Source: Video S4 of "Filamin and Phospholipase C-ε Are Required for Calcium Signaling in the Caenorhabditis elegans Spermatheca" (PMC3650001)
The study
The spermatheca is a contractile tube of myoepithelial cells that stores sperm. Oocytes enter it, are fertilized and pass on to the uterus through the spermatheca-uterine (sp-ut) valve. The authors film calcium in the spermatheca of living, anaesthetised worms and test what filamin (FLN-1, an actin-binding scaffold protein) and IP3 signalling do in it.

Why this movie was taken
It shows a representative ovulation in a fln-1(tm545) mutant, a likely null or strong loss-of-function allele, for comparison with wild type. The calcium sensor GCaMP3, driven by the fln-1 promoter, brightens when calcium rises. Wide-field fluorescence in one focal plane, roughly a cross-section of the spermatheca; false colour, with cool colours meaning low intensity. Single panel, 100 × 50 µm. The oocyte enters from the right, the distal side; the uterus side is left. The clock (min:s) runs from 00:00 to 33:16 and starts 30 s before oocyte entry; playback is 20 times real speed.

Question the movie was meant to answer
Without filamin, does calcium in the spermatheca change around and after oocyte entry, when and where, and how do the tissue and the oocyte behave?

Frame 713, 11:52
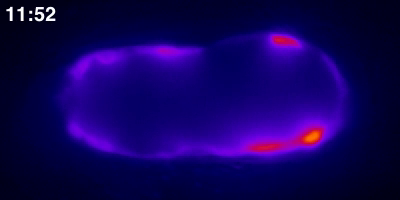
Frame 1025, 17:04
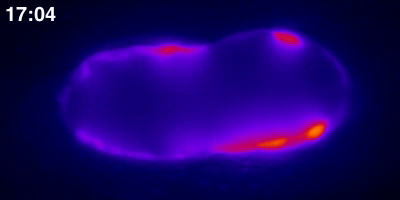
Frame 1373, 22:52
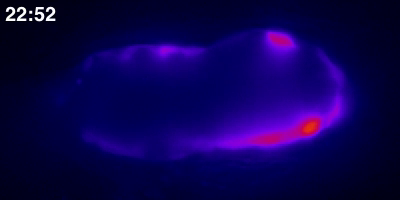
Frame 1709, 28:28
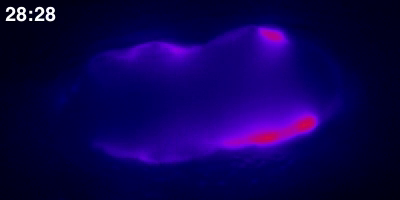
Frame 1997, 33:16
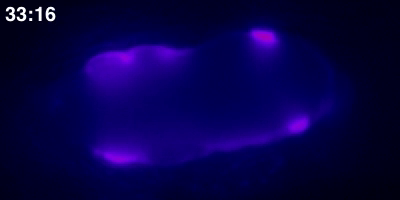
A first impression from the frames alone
High-calcium domain expands slowly from distal to uterine, underneath the fast pulses. Seen: at pulse peaks, strong GCaMP3 signal reaches progressively farther toward the uterus along one flank. It is confined near the distal spot at 10:28, covers most of the distal flank by 15:12, reaches mid-bag at 19:56 and nearly the uterine end by 28:32 and 31:20. By eye its edge advances about 25 µm in 18 min, roughly 1 to 2 µm/min, far slower than the 2 to 4 s lags within each pulse. At 33:16 only the uterine-end cells stay raised, while the distal flank that led earlier has dimmed. Inference: two processes may be superimposed, a fast wave and a slow cell-by-cell recruitment or sensitisation, with distal cells tiring as uterine cells gain. This could explain why the lead reverses after 30:08 and would make the reversal part of a longer programme. Fixed false-colour thresholds and slow tilt or focus drift could exaggerate the advance.

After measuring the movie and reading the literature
Worm sperm-pouch calcium pulses spread in steps
In one filamin-less worm, calcium pulses start in a few cells at the entrance end of the sperm pouch and later involve the rest in uneven steps; part of the apparent slow spread toward the uterus is pulses growing taller, and this movie cannot cleanly separate that growth from a real slow recruitment of cells.

A worm without filamin traps its embryo and its spermatheca begins calcium pulses late. The first reader saw the bright zone at pulse peaks creep toward the uterus and proposed a slow recruitment beneath the fast pulses.

First, the limits. This is one animal. There is no calcium-insensitive channel and no second fln-1 single-mutant movie, so cause is untested. My test for uniform growth also failed its positive control: one growth curve explains 86% of pulse amplitude, but simulated sequential fronts score 84-96%. I do not use it.

The creep is in the pixels. A fixed-threshold edge on the lower flank moves about 27 µm between 10 and 26 min, 1.1-1.3 µm/min at two thresholds and 0.66 at a third. It is not a steady front: it jumps, stalls from 14 to 19 min, falls back at 22 min and stops by about 26 min. Between pulses the bright zone does not advance.

A threshold confuses more cells joining with all cells pulsing harder. Peak/trough ratios cancel thickness. At a ratio of 1.5, two distal segments pulse from 5-7 min, 4 of 4 mid-bag segments first cross at 10:16, and 3 of 3 uterine-most ones at 14:28; two of those three pulse repeatedly only from 19:16. Other thresholds change the ties among mid-bag segments, and at two of them the most distal of the three is last. With haze removed, mid-bag signals at 10:16 are weak, two segments are still weak at 13:52, and all four are clear at 14:28. Those four reach a quarter of their amplitude within one pulse, which argues against a slow march through the mid-bag. Yet half-amplitude comes at 14 min in one and 19-20 min in the other three, which argues for some real stagger. The normalised, haze-subtracted front stops by about 19 min and later retreats.

Distal focus is steady and GFP is quiet, but the bag shifts sideways at 14:28, just when mid-bag pulses become clear. The end dimming of distal cells is real; the reversal of lead follows the edge's stop, so no link is shown.

Other movies help only loosely: distal first and mid-bag later in S7 and one flank of S8, contradicted by the other flank, with tissue sliding in both.

Figure 4A' already plots the distal-first, mid-later pattern; the passages I read do not describe it. Local activity later spreading to coupled neighbours is known in fly discs. The safe statement is stepwise engagement plus growing amplitude in one animal; a slow recruitment finished by about 19 min remains possible.

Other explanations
1. Genuine slow distal-to-uterine recruitment finishing by about 19 min (about 35%). For: 50% onset order L2, L3, then the rest; uterine-most segments last; haze-subtracted front 245 to about 165 px; simulated fronts ending at 18-26 min have a rank-1 share as large as the data. Against: L3-L5 reach 25% within one pulse; 5 of 6 segments past L3 (L4, L6, U3, U4 at 19.3, L5 at 19.9) reach 50% within 40 s, with U5 at 11.0 out of order. A steady march lasting the full 18 min is unlikely: the normalised front has stopped by about 19 min.
2. Focus, tilt, thickness or bleaching alone (about 8%). For: sideways jump at 14:28, the very time mid-bag pulses become clear; bag shortening and rotation. Against: distal spot sharpness steady (0.094-0.112), ratios near 5 inside one pulse, quiet GFP control. Local focus on the mid-bag was not measured.
3. Scattered light (about 7% as main cause). For: the 13:52 mid-bag ratio in L4/L5 is largely haze, and part of the 10:16 one. Against: strong local contrast from 14:28.
4. Reversal of pulse lead caused by the advance: L4 lag relative to L2 goes +2.0, 0.0, -1.8 s (interpolated below 4 s sampling). Reversal comes after the edge stopped; no causal support.

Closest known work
PMC3650001 (source, opened): same animal and kymogram, distal-origin pulses coordinated by INX-12; recruitment order not stated.
PMC7444582 (opened in passages): spermathecal kymograms under PKA changes, distal-to-proximal pulses and some proximal-only calcium; no filamin mutant and no slow expansion in those passages.
PMC8601605 (nearest in kind, opened in passages): fly wing disc, initiator cells with high PLC and coupled standby cells; activity goes from spikes to local transients to waves as drive rises. Same local-to-global kind; differs in tissue and in comparing conditions rather than one 30 min record.
PMC5317010 (abstract only).
Left as new: only the staggered engagement times of distal, mid-bag and uterine-most segments in one fln-1 animal. Not found in eight searches.

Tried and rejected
Separable-growth (rank-1) test: withdrawn after a positive control. Simulated sequential fronts score 0.84-0.96 against 0.86 in the data, separable plus noise 0.97; upper flank 0.95 raw, 0.86 haze-subtracted; lower flank 0.76 haze-subtracted.
Claim that all mid-bag cells sustain pulses from 13:52: weakened, since haze-subtracted L4 and L5 are weak then.
Claim that ratio onsets beyond the distal cells collapse to two pulses: threshold-dependent.
Constant-speed front: rejected. Plateau expansion between pulses: none.
Noise-floor onsets in a check: not used, since dim segments trip at 5-7 min and L2's floor is inflated by movement.
Position against half-amplitude rank correlation (rho=-0.90): not used, since columns within a cell are not independent.
S7/S8 edge-75: not used, because of sliding tissue and S7 saturation.

